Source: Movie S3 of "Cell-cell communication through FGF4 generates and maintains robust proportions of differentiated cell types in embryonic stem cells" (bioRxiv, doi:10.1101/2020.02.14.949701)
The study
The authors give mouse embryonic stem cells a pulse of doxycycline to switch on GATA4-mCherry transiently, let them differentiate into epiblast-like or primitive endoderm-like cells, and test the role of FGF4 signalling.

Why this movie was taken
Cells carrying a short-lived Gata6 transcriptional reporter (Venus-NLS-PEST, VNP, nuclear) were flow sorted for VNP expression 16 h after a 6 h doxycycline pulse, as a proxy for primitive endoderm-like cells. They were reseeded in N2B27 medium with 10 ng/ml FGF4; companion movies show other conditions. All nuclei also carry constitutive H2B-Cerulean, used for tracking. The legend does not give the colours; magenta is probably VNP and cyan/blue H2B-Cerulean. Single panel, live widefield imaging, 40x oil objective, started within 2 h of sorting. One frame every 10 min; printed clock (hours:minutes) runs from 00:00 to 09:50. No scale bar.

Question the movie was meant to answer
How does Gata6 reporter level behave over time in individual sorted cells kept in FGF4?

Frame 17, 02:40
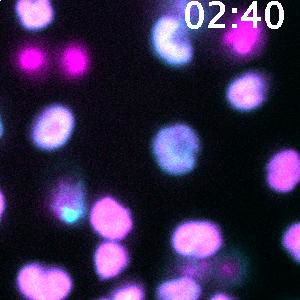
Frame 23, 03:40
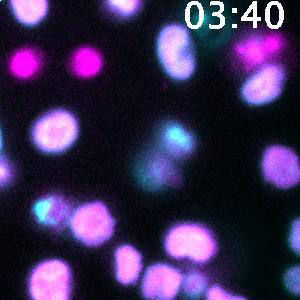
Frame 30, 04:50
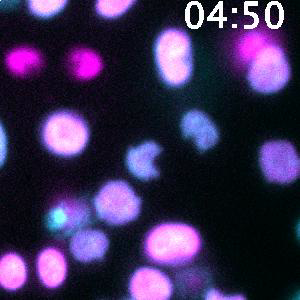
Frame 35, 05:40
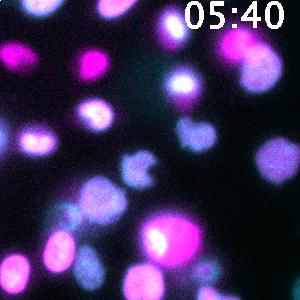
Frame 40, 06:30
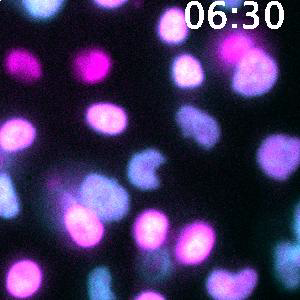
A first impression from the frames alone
Two neighbouring cells lose Gata6 reporter for hours, then regain it shortly before rounding or division. Both nuclei start VNP-rich. Both shift toward H2B-Cerulean from about 02:30 to 05:40 and visibly regain VNP between about 06:30 and 07:10. The right-edge cell then condenses its chromatin at 07:10, and at least one VNP-rich nucleus follows by 07:50. The other cell brightens, rounds and spreads VNP at 07:30-07:40. The notes follow the right-edge dip and separately record a late gain in the upper-right cell, but do not link them as a matched excursion. Inference: because PEST keeps VNP short-lived, this looks like a slow Gata6 promoter pulse or a reversible near-exit from the state. That differs from simple maintenance or loss. A cell-cycle-timed dip, or a shared local input to neighbours, could also produce it.

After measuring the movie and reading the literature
One Gata6 reporter dip and return despite FGF4
In a culture where added FGF4 was said to prevent the temporary loss of the Gata6 reporter after cell sorting, 1 of 9 followed cells lost nearly half its nuclear reporter intensity over about three hours and regained part of it before dividing, while the supposedly matching dip in its neighbour is small and mostly reflects its nucleus spreading out.

First, what could not be tested: whether the dip is caused by sorting, by the cell cycle or by chance needs an ERK or GATA6/NANOG readout and the full raw tracks. What follows separates what is seen from that.

Cells sorted for a short-lived Gata6 reporter (VNP) and kept in FGF4 were said to hold that reporter. The first reader saw two neighbours lose and regain it together before dividing. One of the two stands: 1 clear case among 9 cells followed.

In the right-edge cell, mean VNP drops by nearly half between 02:20 and 05:40 and partly returns by 07:00, just before its chromatin condenses. Total nuclear VNP goes 237 -> 174 -> 244 while total H2B-Cerulean rises from 101 to 143 (also 14). Focus, illumination or flattening cannot be the whole cause. Relative to H2B the return is incomplete (2.4 -> 1.5 -> 1.77). The cell touches the image edge, and an automatic dip criterion did not flag it.

The upper-right cell is mostly geometry. Its nucleus grows from about 1,060 to 1,800 pixels, so brightness falls in both channels. Away from its blurred neighbour the ratio moves only 1.5 -> 1.27 -> 1.5, total VNP falls about 11%, and the final brightening is matched by H2B as the cell rounds. Its minimum comes two hours earlier. There is no matched excursion.

Is the return tied to division? Of six cells followed towards mitosis, three rise, two fall and one is mixed. One newborn daughter rises threefold without dividing while her sister barely changes. So it is no general rule, though a subset may behave so.

In plain N2B27, sorted cells dip and some recover. In that movie I could follow one such return, 1.90 -> 1.2 -> 1.61, among ten tracks, most of which end too early. In MEK inhibitor none of ten returns. I infer, at about 50%, that the right-edge cell shows a damped, late version of this transient. Spontaneous promoter fluctuation is the main rival.

The preprint says FGF4 prevented the transient, the published version that it was not observed. Yet the FGF4 panel of Figure 5C contains about three traces, by eye, that sink towards threshold near 5 h and climb by 7 h. So the behaviour appears to be plotted already, without remark. What remains is a modest qualification resting on one cell. The authors' central-disc mean is not corrected for nuclear spreading, so some plotted dips may be partly geometric. Ratio traces of all raw tracks would settle how many are real.

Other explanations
1) Rise timed to approaching mitosis (about 20% for E). Of 6 cells followed towards mitosis, 3 rise in ratio (E; the top cell 0.94 -> 1.29; the left cell, +45%), 2 fall (B 2.0 -> 0.89; central mother 1.03 -> 0.92) and U is mixed; the S2 cell also rises before dividing. So not a general rule, but a subset is not excluded. Daughter D1 rises 0.73 -> about 2.3 (VNP total 83 -> 302 k) after birth without dividing by 09:50, sister D2 only 0.82 -> 1.2, so a rise does not need mitosis.
2) Spontaneous promoter fluctuation or reversible near-exit (about 25%). The opposed courses of B, D1 and D2 fit cell-to-cell variability. Not separable from the best explanation with one reporter.
3) Shared local signal to neighbours (under 5%): minima about 2 h apart, nuclei about 97 px apart at E's minimum, and 1 clear excursion, not 2. No direct test possible.
4) Optical: focus, flattening, blur, clipping. Rejected as the whole cause for E; accepted for most of U.

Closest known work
Nearest: PMC8602943 (opened by passages), the published source: same cells, movies and reporter; transient loss and return in N2B27, stated not to be observed with FGF4. What is left as new is only the remark that a single cell in FGF4 does dip and return. 
PMC8918804 (opened by passages): ERK pulses in ES cells grow with FGF4 dose and are commoner early in the cell cycle; no Gata6 reporter in the passages read. 
PMC9417417 (opened by passages): time-lapse of an Hhex reporter and cell-cycle length in primitive endoderm priming, over days. 
PMC3602340 (abstract only): dynamic Nanog reporter; similar question, different gene.

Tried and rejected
First segmentation on the blue channel merged U with its magenta neighbour and used offset seeds; redone on H2B at two thresholds. Whole-nucleus VNP of U from f23 rejected as contaminated by the neighbour. The mirrored-blur estimate was often undefined or used a wrong neighbour centroid, so only far-half values are used. Automatic dip counting gave too few long tracks for a rate and did not flag E: its recovery window and the mitotic frames lower the measured return to 9% in ratio and 19% in mean, 28% in total; E rests on direct tracks. Both flags it did raise (S1, S4) were near-zero signals, so it has no positive control for a true dip and return. Central mother to D1 (ratio 1.0 -> 0.73 -> 2.3) also looks like a dip and return along a lineage, but not counted because mitosis lies in between.

